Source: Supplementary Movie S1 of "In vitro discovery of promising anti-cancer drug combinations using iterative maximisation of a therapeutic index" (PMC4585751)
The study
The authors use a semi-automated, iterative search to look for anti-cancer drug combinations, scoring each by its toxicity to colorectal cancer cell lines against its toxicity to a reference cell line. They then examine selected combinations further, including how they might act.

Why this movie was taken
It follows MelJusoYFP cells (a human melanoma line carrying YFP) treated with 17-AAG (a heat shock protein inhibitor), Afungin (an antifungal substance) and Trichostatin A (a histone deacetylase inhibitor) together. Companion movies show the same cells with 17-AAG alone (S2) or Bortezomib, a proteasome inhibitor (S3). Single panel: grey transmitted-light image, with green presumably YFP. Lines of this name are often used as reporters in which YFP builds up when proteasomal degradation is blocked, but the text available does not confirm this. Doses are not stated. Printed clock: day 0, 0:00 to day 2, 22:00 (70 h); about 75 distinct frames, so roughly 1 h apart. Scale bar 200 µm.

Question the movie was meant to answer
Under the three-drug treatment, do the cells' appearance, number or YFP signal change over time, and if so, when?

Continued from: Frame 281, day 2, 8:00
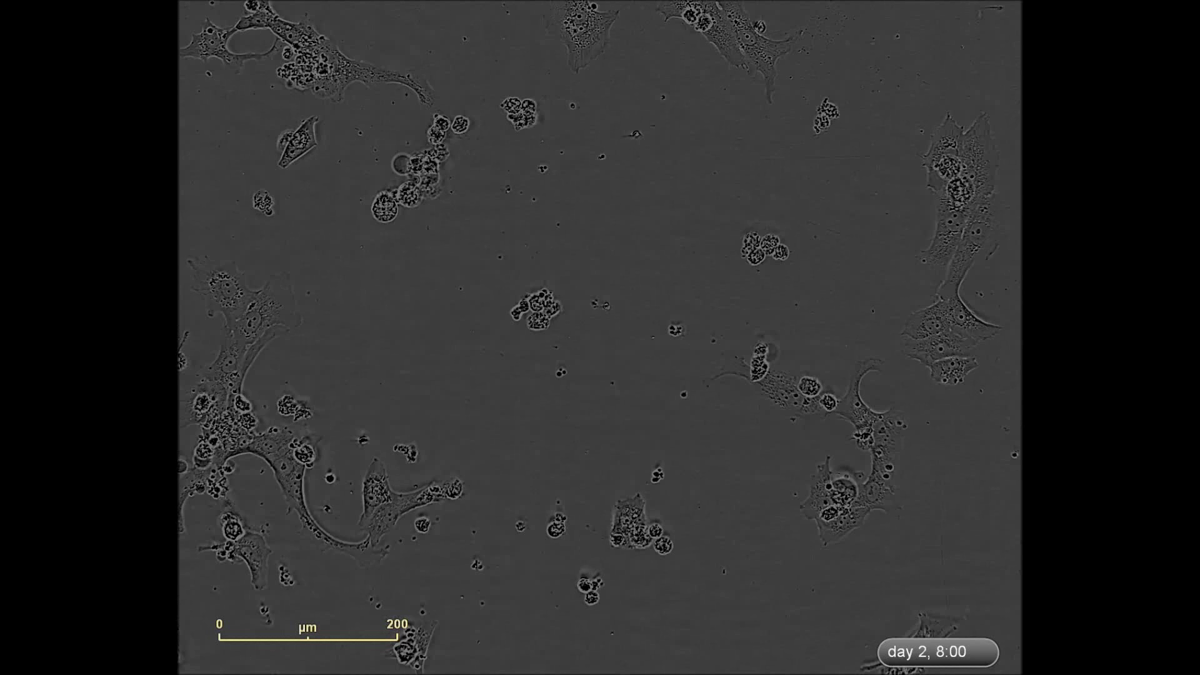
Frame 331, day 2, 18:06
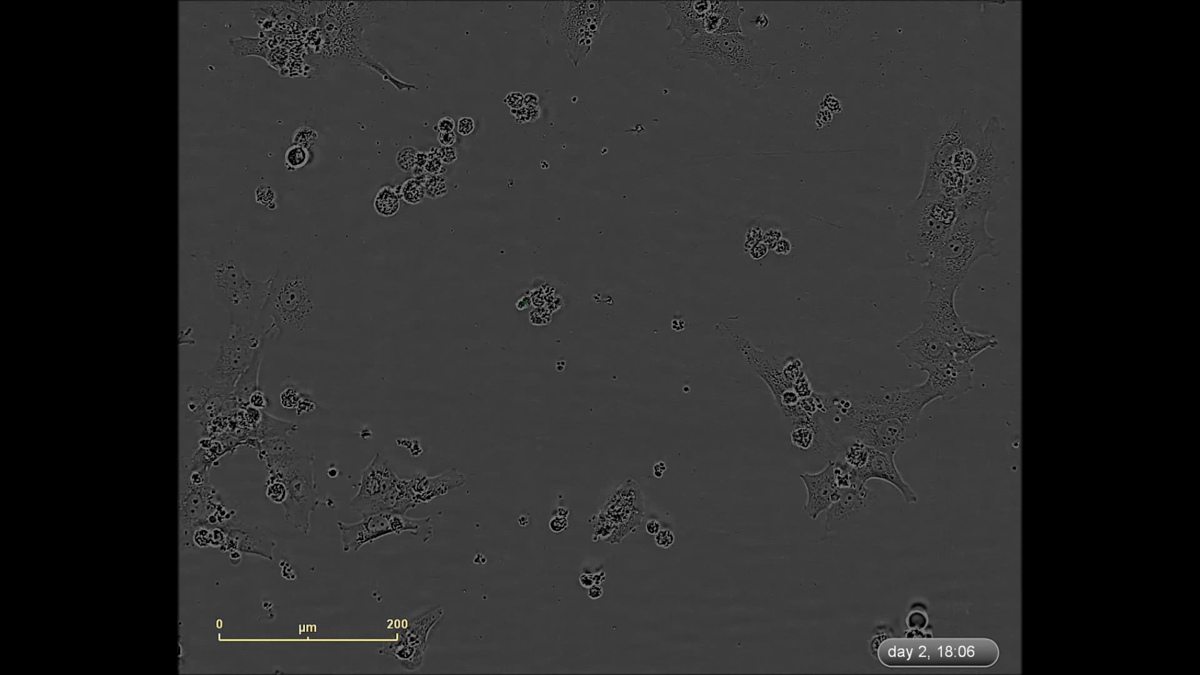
Surviving melanoma cells keep crawling and re-spreading late on day 2, while isolated cells still round up. The large group's curved bridge divides as its contents draw toward opposite ends: a flat cell body gathers beside the former spindle by 12:00, a thin tether remains at 14:00–16:00, and by 18:06 the two sides are separate. Opposing traction on intact adhesions, and not death, probably broke this link.

The right-hand branched group flattens from 10:00 and joins the elongated group above only after 16:00, so its earlier sheet loss was reversible. The bottom-centre cell elongates with a thin lamella, free of its two-sphere neighbour.

Against this, the small spindle near the ballooned cluster becomes a smooth, bright-rimmed sphere between 14:00 and 16:00 without blebbing, which fits mitotic rounding as well as detachment. The cell at the lower field edge rounds progressively from 12:00 and swells.

Faint YFP is again detectable, from 14:00, in the shrunken body on the central cluster's edge, which has otherwise stopped changing. I therefore correct my earlier reading: its disappearance may have been signal near the detection limit, not true reporter loss.

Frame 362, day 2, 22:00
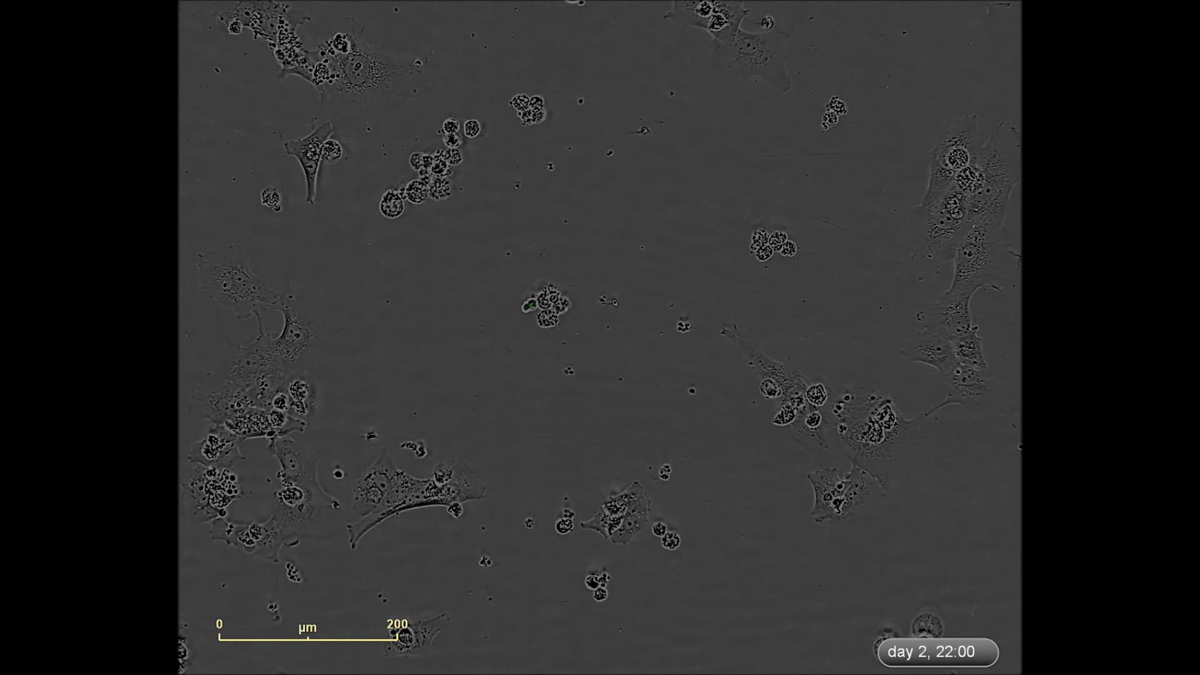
Even at 70 h, some melanoma cells can reverse rounding while others contract. The small rounded cell near the ballooned cluster is a single tapered spindle again by 20:00 and widens at one end by 22:00, so it rounded for some hours and re-adhered without a visible division. The bottom-centre cell also broadens its lamella and extends a process from the opposite side, showing that it can still protrude.

The right-hand branched group splits by 20:00. One arm of its lower part is gone and a pair of granular bodies lies where it joined, probably including the rounded-up cell. At that moment the middle cell is still flat with a clear nucleus. By 22:00 the granular pair sits on top of it, hiding the nucleus, while its lamella and a thin tether to the cells above remain. The flat cell may have drawn the dying bodies onto itself; its own death is not shown.

In the large group, the border of the lower opening becomes a blebbing clump after 20:00. Beside it, the two outer cells join by 20:00 along a concave edge that lengthens by 22:00, so they still bear tension.

Faint YFP persists only in the small body on the central cluster. Over the movie, widespread detachment and death from the first day leave persistent survivors, with no population-wide YFP rise.

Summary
Melanoma cells depend on adhesions and contractile actomyosin to stay spread. In other work, 17-AAG inhibits Hsp90 and Trichostatin A alters transcription, which together probably strain protein quality control. Afungin's role here is unknown. Early on, cells spread, round up and re-spread reversibly, and two rounded cells probably divide between 2 and 6 h. Three cells carry a pulse of YFP: one at 0–2 h, lost as it probably divides; one from 2 h that fades by 10 h; and one clear from 4 h, bright to 10 h, down about 25-fold at 12 h and gone by 14 h. Group collapse starts around 10–12 h and rounding peaks at 24–26 h, as cells detach, bleb and become granular spheres; some later balloon, suggesting membrane failure. Most of these clusters stay in place to 70 h. From about day 1, 10:00, survivors rearrange, and between 14:00 and 20:00 they refill gaps and join neighbours. On day 2 they crawl, bridge and re-spread while others still contract, leaving large flat cells among dead-looking clusters.

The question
The movie answers this partly. Appearance clearly changes: the bright-rimmed, rounded signal stays level to about 12 h, rises to about 1.7 times its starting value at day 1, 0:00–2:00, and is back to the start by day 1, 16:00, as spheres lose their rims. Attached cells decline mainly between 10 and 30 h, with flat survivors still present at day 2, 22:00. Total number is unresolved because remnants persist, cells overlap and the view shifts. YFP changes only in rare cells, brightest at 6–10 h (see day 0, 10:00), then faintly in one small body of the central cluster on day 2.

The companion movies sharpen this. Bortezomib makes most cells YFP-bright within hours, before they round and die. In other work MelJuSo cells with Ub-G76V-YFP stay dark until the proteasome is inhibited (PMC3507821), so this line probably reports proteasome block, and the combination shows no comparable block. With 17-AAG alone, YFP is essentially absent and cells round from 10–12 h with a similar peak near 20 h and similar spread survivors. By eye, then, the combination's course cannot be separated from that of 17-AAG. There is no untreated control or death marker, densities differ between movies, and mild proteasome impairment is not excluded.

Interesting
First, YFP rises and falls within hours in single cells, and most death occurs without it. This could reflect transient clearance failure, a burst of expression or, for the first cell, mitosis. I am confident of the pulse, not its cause. Tracking YFP with a constitutive reporter, a cell-cycle marker and a proteasome-activity probe, with and without Trichostatin A, would separate them.

Second, cells that looked lost recover. A group balled up at 4–8 h is a spread spindle by 12–14 h, and the granular mass of the lower cluster at day 1, 20:00 occupies the site of a broad, flat cell by day 2, 22:00. This may be reversible rounding, recovery from early apoptosis, or a hidden survivor emerging. Recovery of spreading is fairly sure, cell identity less so; nuclear labels and a caspase sensor would test it.

Third, late survivors look larger, flatter and more granular than the starting cells. Senescence, polyploidy, vacuole build-up or uptake of dead neighbours are possible. This is a moderate-confidence impression; measure area and DNA content, stain for senescence and lysosomes, and test regrowth after washout.

